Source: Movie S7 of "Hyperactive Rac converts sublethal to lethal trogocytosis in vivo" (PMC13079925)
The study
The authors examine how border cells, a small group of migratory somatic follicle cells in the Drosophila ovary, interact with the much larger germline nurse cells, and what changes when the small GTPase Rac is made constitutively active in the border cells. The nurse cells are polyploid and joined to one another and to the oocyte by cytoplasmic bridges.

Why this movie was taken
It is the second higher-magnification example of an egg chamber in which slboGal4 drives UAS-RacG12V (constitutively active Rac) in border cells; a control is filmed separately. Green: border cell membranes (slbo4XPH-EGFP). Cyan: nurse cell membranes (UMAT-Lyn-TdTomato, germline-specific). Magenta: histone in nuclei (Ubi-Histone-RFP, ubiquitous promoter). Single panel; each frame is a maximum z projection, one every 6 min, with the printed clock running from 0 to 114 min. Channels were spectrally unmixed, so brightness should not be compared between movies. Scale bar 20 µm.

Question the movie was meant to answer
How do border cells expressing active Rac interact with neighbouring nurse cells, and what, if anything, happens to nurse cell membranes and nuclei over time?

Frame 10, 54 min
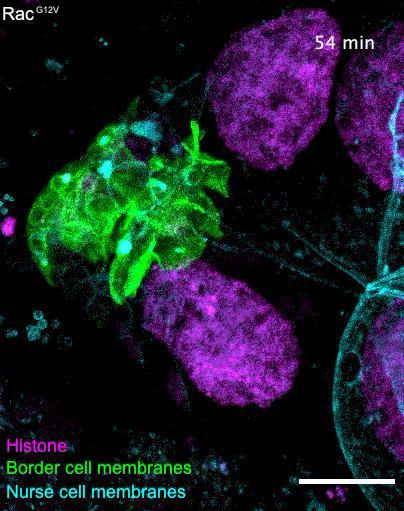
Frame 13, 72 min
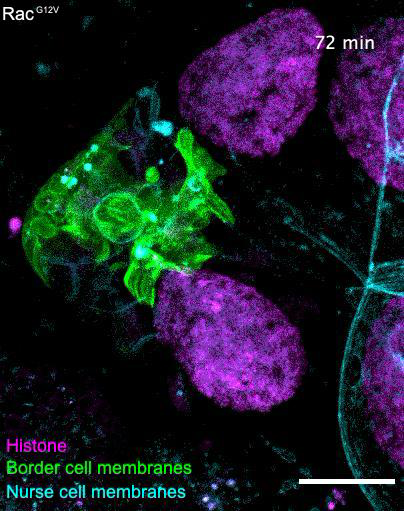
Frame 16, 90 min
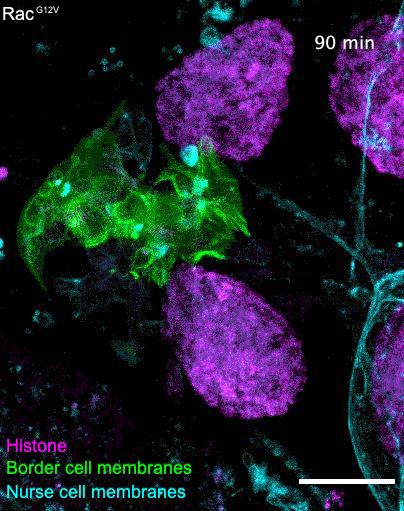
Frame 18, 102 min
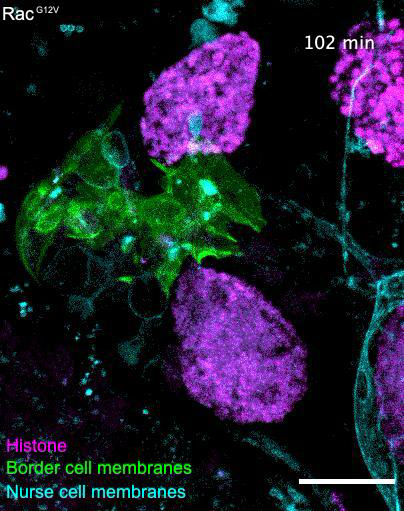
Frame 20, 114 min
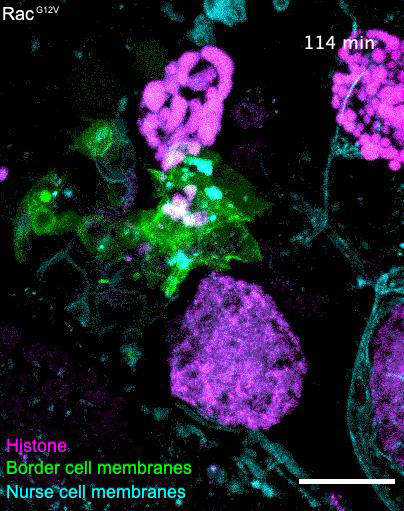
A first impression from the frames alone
Chromatin collapse divides the nurse cells by side, not by border cell contact. Frames: the third nucleus, with no visible border cell contact, brightens by 84-90 min and is breaking into balls by 96-102 min. The farther nucleus follows within about 6 min. The near nucleus, beside the cluster for most of the movie, stays mostly fine-grained, and so does the visible part of the fourth nucleus. The collapsing pair are neighbours on one side of the chamber. Established: nurse cells are joined by ring canals in a fixed branching pattern, so neighbours in space need not be directly linked. Inference: a death signal, calcium or energy loss may spread along one branch of the cyst, with some canals acting as barriers. If so, border cells could trigger death of cells they never touch.

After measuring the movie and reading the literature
Collapse order need not follow border cell touch
In one fly egg chamber, a nurse cell nucleus never seen near the killer border cells collapsed together with, and probably just before, a touched one, while another touched nucleus lagged by roughly 25 minutes and had only begun to brighten when filming stopped.

First, what is missing: bridges are not labelled, there are no raw z stacks, and the movie stops before the near nucleus resolves. A route along one branch of the cyst therefore cannot be tested here.

The observation itself is real. In this chamber two of the three fully readable nuclei collapse within minutes of each other. One, the farther nucleus, is pinched by border cells from 78 min; the other, the third, stays at least 22 um from the visible cluster in projection. By whole-nucleus brightness the third is ahead by 4-5 min, and at 102 min it is already balls while the farther is a network. That lead is likely but soft: moving the measuring disc keeps it in 56 of 60 trials at the +25% level but only 35 of 53 at +50% with one baseline, and stack scan time could shift a few minutes. The solid part is that the near nucleus, in contact from 30 min on, lags by about 25 min.

It lags rather than escapes. At 114 min it is 10% or more above its trend and coarsening. Its later death is inference. The fourth nucleus is too cropped to count.

Other movies give a mixed answer on contact. In S9 a posterior nucleus loses its barrier first and a far-anterior one last. In S11 a nucleus well away from the cluster condenses about 20-25 min before a nearer one, but the rearmost is also late. In S4 all 8 tracked nuclei start within about 12 min, and the one next to the border cells is in the first group, against my reading. S6 and S15 cannot tell. So nearest-is-not-first holds in 2 of 5, and a lasting split by side in none.

The paper already reports spread through the syncytium, counts synchronous and asynchronous chambers, and captions S9 as posterior first. Fig. 3E is this movie. Its sentence that condensation began in the contacted cell and then spread is not clearly borne out by these frames, though triggering could precede visible condensation or contact could lie off frame. Posterior follicle cells expressing the driver are another possible source, and imaging in Fig. S1C shows no calcium influx.

A shared death signal in a germ cell cyst is known from fly testis. My searches found no collapse order by bridge distance. What remains is a small correction and an open question: what sets the order?

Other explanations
Percentages overlap. 1) Second source, chiefly posterior slboGal4-positive follicle cells carrying RacG12V: 20%. For: cleaved Dcp-1 there before germline death (Fig. S5); S9 posterior first. Against: S11's rearmost tracked nucleus is late; oocyte lies between; S7's posterior is out of frame. 2) Hidden contact of the third cell off frame or in depth, or contact with the cell body rather than the nucleus: 25%. For: projection and cropping. Against: visible cluster stays 21.7 um away from its nucleus. 3) The paper's reading, contacted farther cell first, third following: 20%. For: cluster pinches the farther nucleus from 78 min; triggering may precede histone change; 18 of 53 disc trials at +50% reverse the lead. Against: onset at +25% favours the third in 56/60 and 59/60 trials. 4) Branch barrier in the bridge tree: 8%. For: two early and two late nuclei in one chamber. Against: bridges not traced, near nucleus starts to rise, 0 of 5 other movies show a spared half. 5) Scan-time or edge artefact explains the third-over-farther lead: 20%; explains the near lag: under 3%, as it spans four intervals.

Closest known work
PMC13079925 (opened): the same movie and the same claim of spread and asynchrony; differs in naming the contacted cell as initiator. PMC5577909 (opened, passages): fly testis cysts die whole when only some cells show DNA damage, needing the fusome, and open bridges alone are argued not to suffice; differs in tissue, trigger and no order along branches. PMC8228772 (opened, passages): starvation death synchronous, developmental nurse cell death asynchronous. PMC6613820 (opened, passages): asynchronous acidification of nurse cells by adjacent follicle cells. PMC11385318 (not opened): ring canal scaling by lineage. Left as new: only that the order in Fig. 3E's own movie does not clearly support contact-first, and that a second contacted nucleus lags.

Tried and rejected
S4 as support for 'nearest not first': withdrawn after tracking, its border-cell-adjacent nucleus coarsens with the first group (replacing the fixed-ROI reading of). A firm 10 min lead of the third over the farther nucleus: withdrawn, method-dependent. Permanent division by side: near nucleus rises at the end. Posterior-first as a rule: S11's rearmost nucleus is late. Bleaching or global gain: nuclei rise at different times in the same frames. S9 upper-left trace: contaminated by follicle nuclei. S6: display saturated, condensation only in the last frames. S15: thin view, green faded.

